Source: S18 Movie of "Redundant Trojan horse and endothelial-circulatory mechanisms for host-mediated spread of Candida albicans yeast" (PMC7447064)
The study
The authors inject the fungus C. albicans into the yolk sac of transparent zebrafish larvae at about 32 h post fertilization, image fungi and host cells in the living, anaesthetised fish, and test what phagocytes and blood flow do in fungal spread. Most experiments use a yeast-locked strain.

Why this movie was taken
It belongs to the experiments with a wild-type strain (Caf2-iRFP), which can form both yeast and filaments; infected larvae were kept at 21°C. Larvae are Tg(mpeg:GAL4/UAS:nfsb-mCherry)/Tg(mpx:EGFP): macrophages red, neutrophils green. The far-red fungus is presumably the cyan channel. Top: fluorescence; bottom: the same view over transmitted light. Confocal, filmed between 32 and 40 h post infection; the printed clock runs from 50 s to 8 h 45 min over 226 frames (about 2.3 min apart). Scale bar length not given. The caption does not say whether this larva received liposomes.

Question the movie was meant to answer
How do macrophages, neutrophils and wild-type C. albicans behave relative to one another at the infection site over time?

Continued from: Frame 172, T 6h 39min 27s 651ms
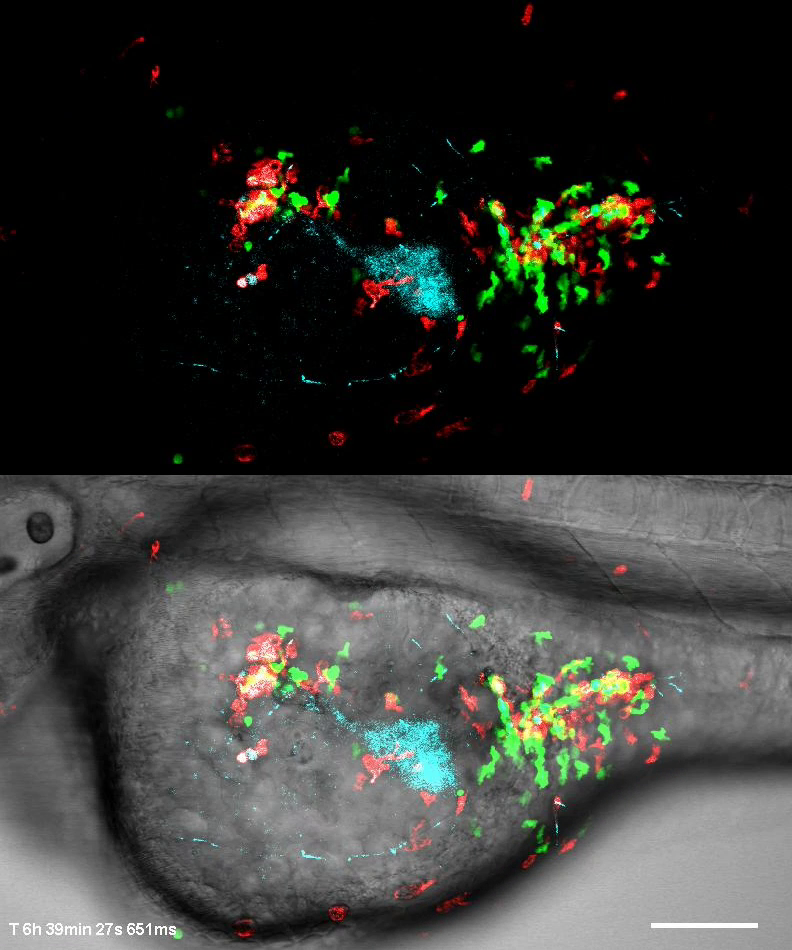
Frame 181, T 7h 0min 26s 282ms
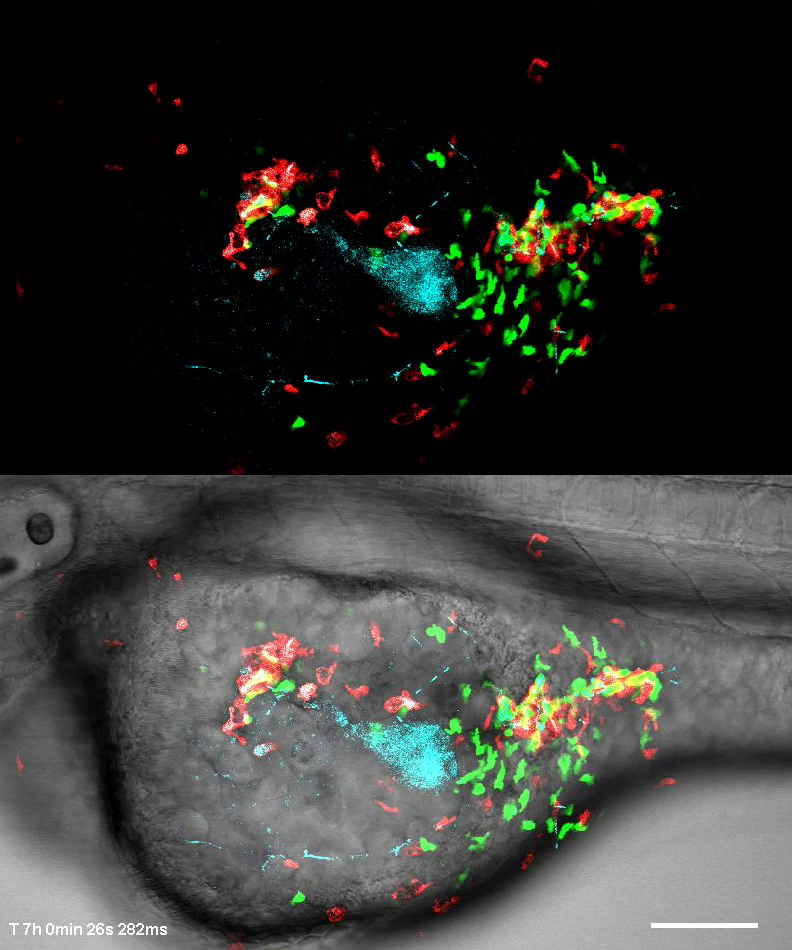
The neutrophils have entered another release phase, reaching the main mass's border without turning on it. They streamed ventrally from the posterior hyphae, lined the mass's posterior-ventral edge by about 6 h 51, and remain spread as separate cells between mass and ventral yolk. The release is partial: EGFP area over the posterior hyphae fell by only about a seventh from its level at 6 h 30. Only occasional neutrophils overlap the mass, so being nearby is not enough to trigger swarming there; its depth or weak local signals could explain this. Macrophages stay on the posterior hyphae, more exposed now, and a mixed cap persists at the yolk extension.

The macrophage stretched over the mass had withdrawn by 6 h 46. Another worked along the dorsal edge from about 6 h 51, and the one there now overlaps iRFP signal, perhaps fungus it holds. Anteriorly, the iRFP-positive macrophage stretched up toward the cluster, and by 6 h 51 such a cell lay apart from the bright body, which persists, so that contact was transient.

A macrophage and a neutrophil have just appeared near the ventral hypha. Its tip shows no clear advance, but its side buds have lengthened, the posterior one into a short branch.

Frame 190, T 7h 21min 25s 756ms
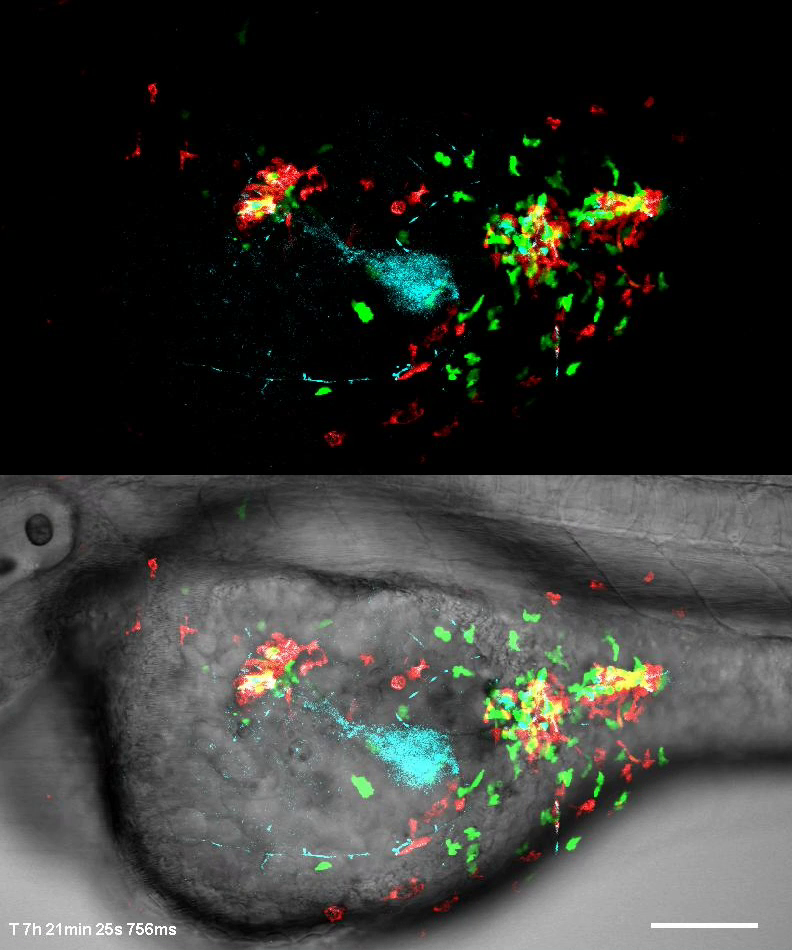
The neutrophils partly reversed their release, but into two separate foci, the posterior branches and the yolk-extension cap, rather than one continuous coat. Both looked more compact by about 7 h 19. Regrouping is incomplete: many neutrophils are still scattered over the ventral-posterior yolk, where they have only just begun to thin, and some spread dorsally. Macrophages occupy the core of both foci, consistent with two local sources of attractant. One or two neutrophils reached the main mass's edge without drawing in others.

At that mass, the dorsal macrophage pushed a process over the fungus at 7 h 05, withdrew it by 7 h 10 and is now rounded and detached, so probing left no visible gap.

Anteriorly, macrophage signal overlapped the iRFP-bright body at 7 h 05, and the body was lost from view by about 7 h 10. Around then iRFP-positive macrophages ran ventrally, one reaching the ventral hypha, so fungus was possibly carried off, though the transfer is unresolved. That hypha is no longer unattended: elongated macrophages lay along it briefly and now flank its posterior end. There the side branch has become a bright fork about two neutrophil widths long, so the visit did not stop growth, although the anterior tip shows no clear advance.

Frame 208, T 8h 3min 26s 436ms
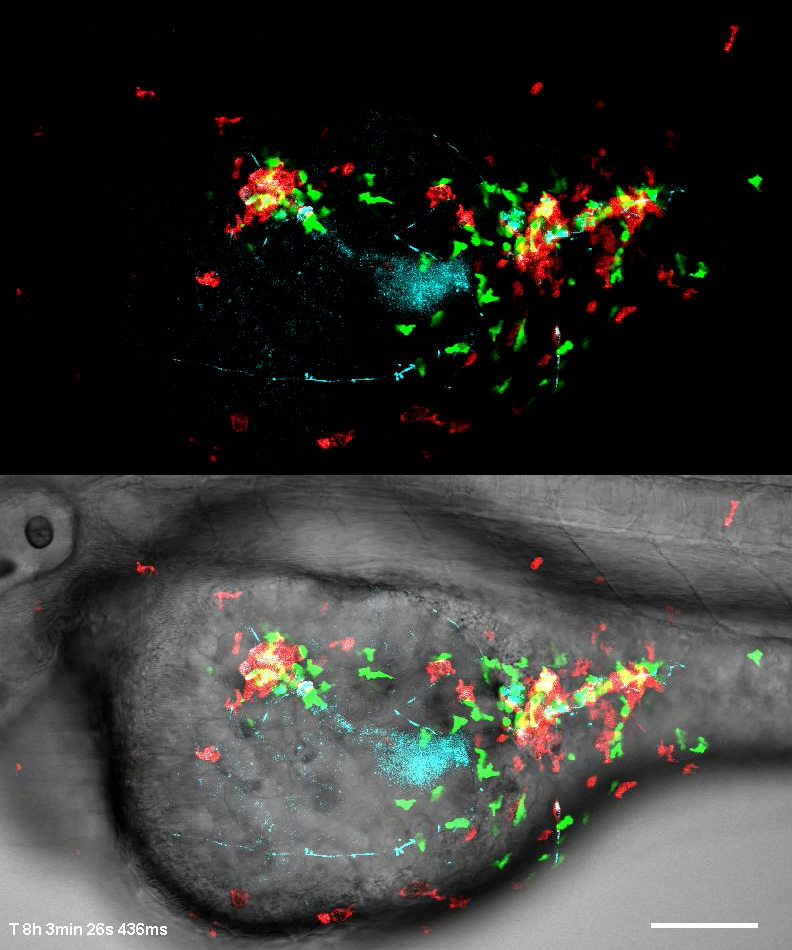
The neutrophils completed another packing and release, but this time some moved anteriorly and partly renewed the attack on the anterior cluster. They packed the posterior branches most tightly around 7 h 28 to 7 h 35, fanned out dorsally and ventrally by 7 h 42, then spread over the dorsal yolk. By 7 h 56 several lay in a line beside the anterior macrophages, and they now crowd that cluster's posterior-ventral edge. An iRFP-bright object overlapping macrophage signal had appeared there by 7 h 42, so signals from a fungus-laden or damaged macrophage may be drawing them, though this is a guess.

The fungus outlasts these swarms. Macrophages still hold the posterior core as neutrophil cover thins, but iRFP-bright bodies among them have become larger and brighter, and the hypha is exposed between the two foci and beyond the yolk-extension cap. A thin hypha along the main mass's dorsal edge has also lengthened posteriorly from a short stub to several neutrophil widths; growth is likely, though some of it may have come into focus.

Several neutrophils overlapped the main mass around 7 h 56 but mostly left, without swarming. Its iRFP area shrank by about a third in these 42 minutes, by loss or by changed depth. Macrophages also left the ventral hypha, which keeps its side branch.

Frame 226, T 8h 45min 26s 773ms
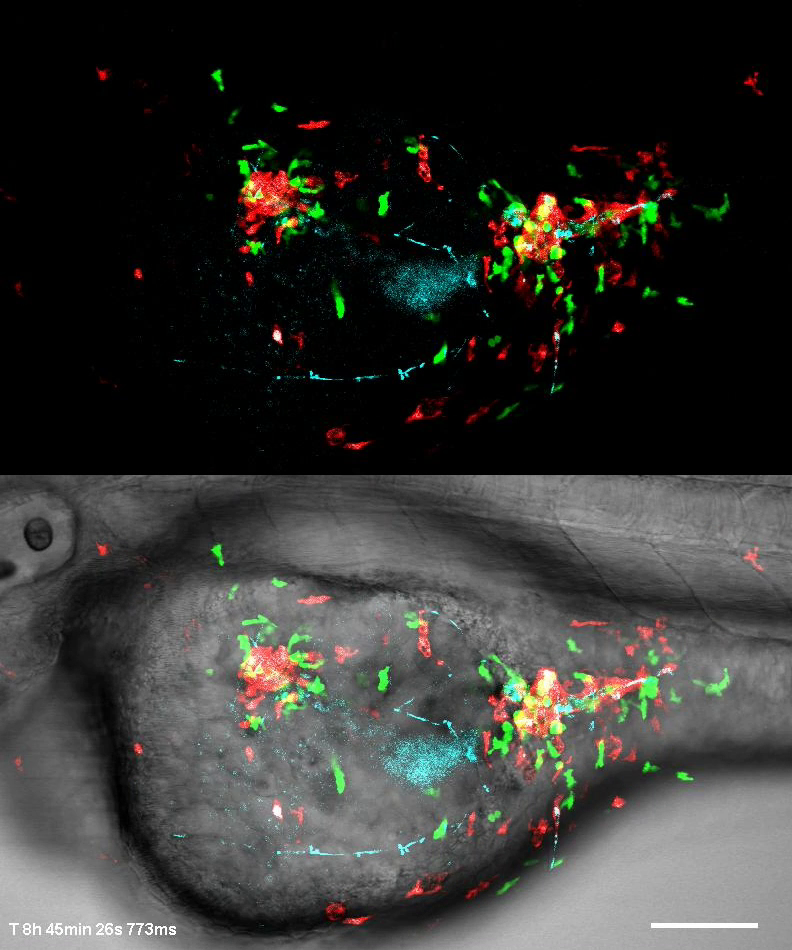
The neutrophils now attend both phagocyte clusters at once, while the macrophages remain the stable cores; EGFP area in view has begun to fall. Neutrophils crowded the posterior side of the anterior cluster from about 8 h 17 to 8 h 24, and now surround it more widely, several pointing inward. The iRFP-bright object at its edge was lost from view by 8 h 17, yet they stayed, so my guess that it was drawing them is weaker.

Posteriorly, rounded EGFP bodies overlap the compact macrophage core; these may be packed neutrophils or dying ones being engulfed. iRFP-bright bodies there are still prominent. Neutrophil cover thinned along the yolk-extension hypha, exposing filament with macrophages aligned on it. An iRFP-positive macrophage worked the dorsal yolk from about 8 h 24, and another now sits in the anterior-ventral yolk, consistent with macrophages carrying engulfed fungus away.

The fungus is changing unevenly. The main mass, visited until about 8 h 24, has faded to a small haze. The hypha along its dorsal edge was touched by a macrophage near 8 h 15 but lengthened further and forked, and the ventral hypha keeps its side branch. Over nearly nine hours, phagocytes repeatedly reached the fungus and probably took up fragments, but hyphae survived and new ones probably grew.

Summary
Filamentous C. albicans holds the yolk while two phagocytes respond on different timescales. At the start, macrophages already clustered on anterior filaments and many neutrophils were near the ear. At about 47 min one neutrophil clamped onto the end of a posterior filament; the held piece broke away, curled and stayed with that cell for over four hours. Around 1 h 45 other neutrophils began swarming there. They then dispersed and regrouped repeatedly: sparse at 3 h 05, regrouped by 3 h 51, dispersed at 5 h 11, most tightly packed near 6 h 00, fanned out at 7 h 00, packed again near 7 h 30. Meanwhile EGFP area in view rose about fourfold to a peak near 6 h 15, so recruitment underlies the waves. Macrophage clusters remained as cores, and anteriorly a dorsal filament was bent within one from about 4 h 38. The ventral hypha grew at up to about two neutrophil widths per hour until about 3 h 51; its tip then slowed or left focus, but side branches grew after 6 h 15. The main mass drew only brief visits and faded strongly. A hypha along its dorsal edge lengthened from about 7 h 20. Attractants probably drive the swarms, but no signal was imaged.

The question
The movie answers this partly. Macrophages form lasting clusters on particular filaments, while neutrophils accumulate and come and go in waves around them (3 h 05, 6 h 00, 7 h 00, 8 h 45). Later releases are partial: many neutrophils stay on the posterior hyphae. Both cells largely bypass the ventral hypha and only probe the main mass. Seizing, breaking and bending of filaments show real attack, but hyphae persisted and probably grew beside the swarms, so containment is incomplete. iRFP-positive macrophages suggest uptake and transport of fragments, but projected overlap cannot prove engulfment. Killing is unresolved: fungal iRFP also fades in the study's Rac2-D57N control-liposome larva, so bleaching may contribute, but here posterior and ventral hyphae brightened after 7 h while the mass dimmed, so bleaching alone cannot explain its fading; depth or real loss remain. This is one larva of unknown liposome treatment, without a matched phagocyte-depleted comparison, so the phagocytes' effect on growth cannot be judged.

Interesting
1. One neutrophil held a broken hyphal end from about 47 min, was overrun after 5 h 20, and part of the tightest swarm closed over its place near 5 h 55. In zebrafish wounds, swarms start around a pioneer neutrophil that releases its contents (PMC8298094). The grip is clear; identity through brief hiding is probable, and death is a guess. Image a death or chromatin reporter, and ablate such a cell.

2. Neutrophils swarm repeatedly at the same macrophage-occupied sites, at irregular intervals of roughly half an hour to over an hour. Attractant may be renewed and then shut off, perhaps by receptor desensitization. The cycling is clear, its cause unknown. Track cells in 3D, then ablate macrophages or block LTB4 or Cxcr2 signalling.

3. Hyphae fared unequally. A filament inside the anterior cluster went from straight to hooked between 4 h 33 and 5 h 11, resembling the folding that macrophages impose on C. albicans hyphae elsewhere (PMC8053999), while the less attended ventral and dorsal-edge hyphae branched or lengthened. Deep fungus may be inaccessible, or expose fewer recognized wall sugars. The difference is clear, the reason a guess. Measure depth with a yolk-membrane marker, and growth of touched and untouched tips in 3D.

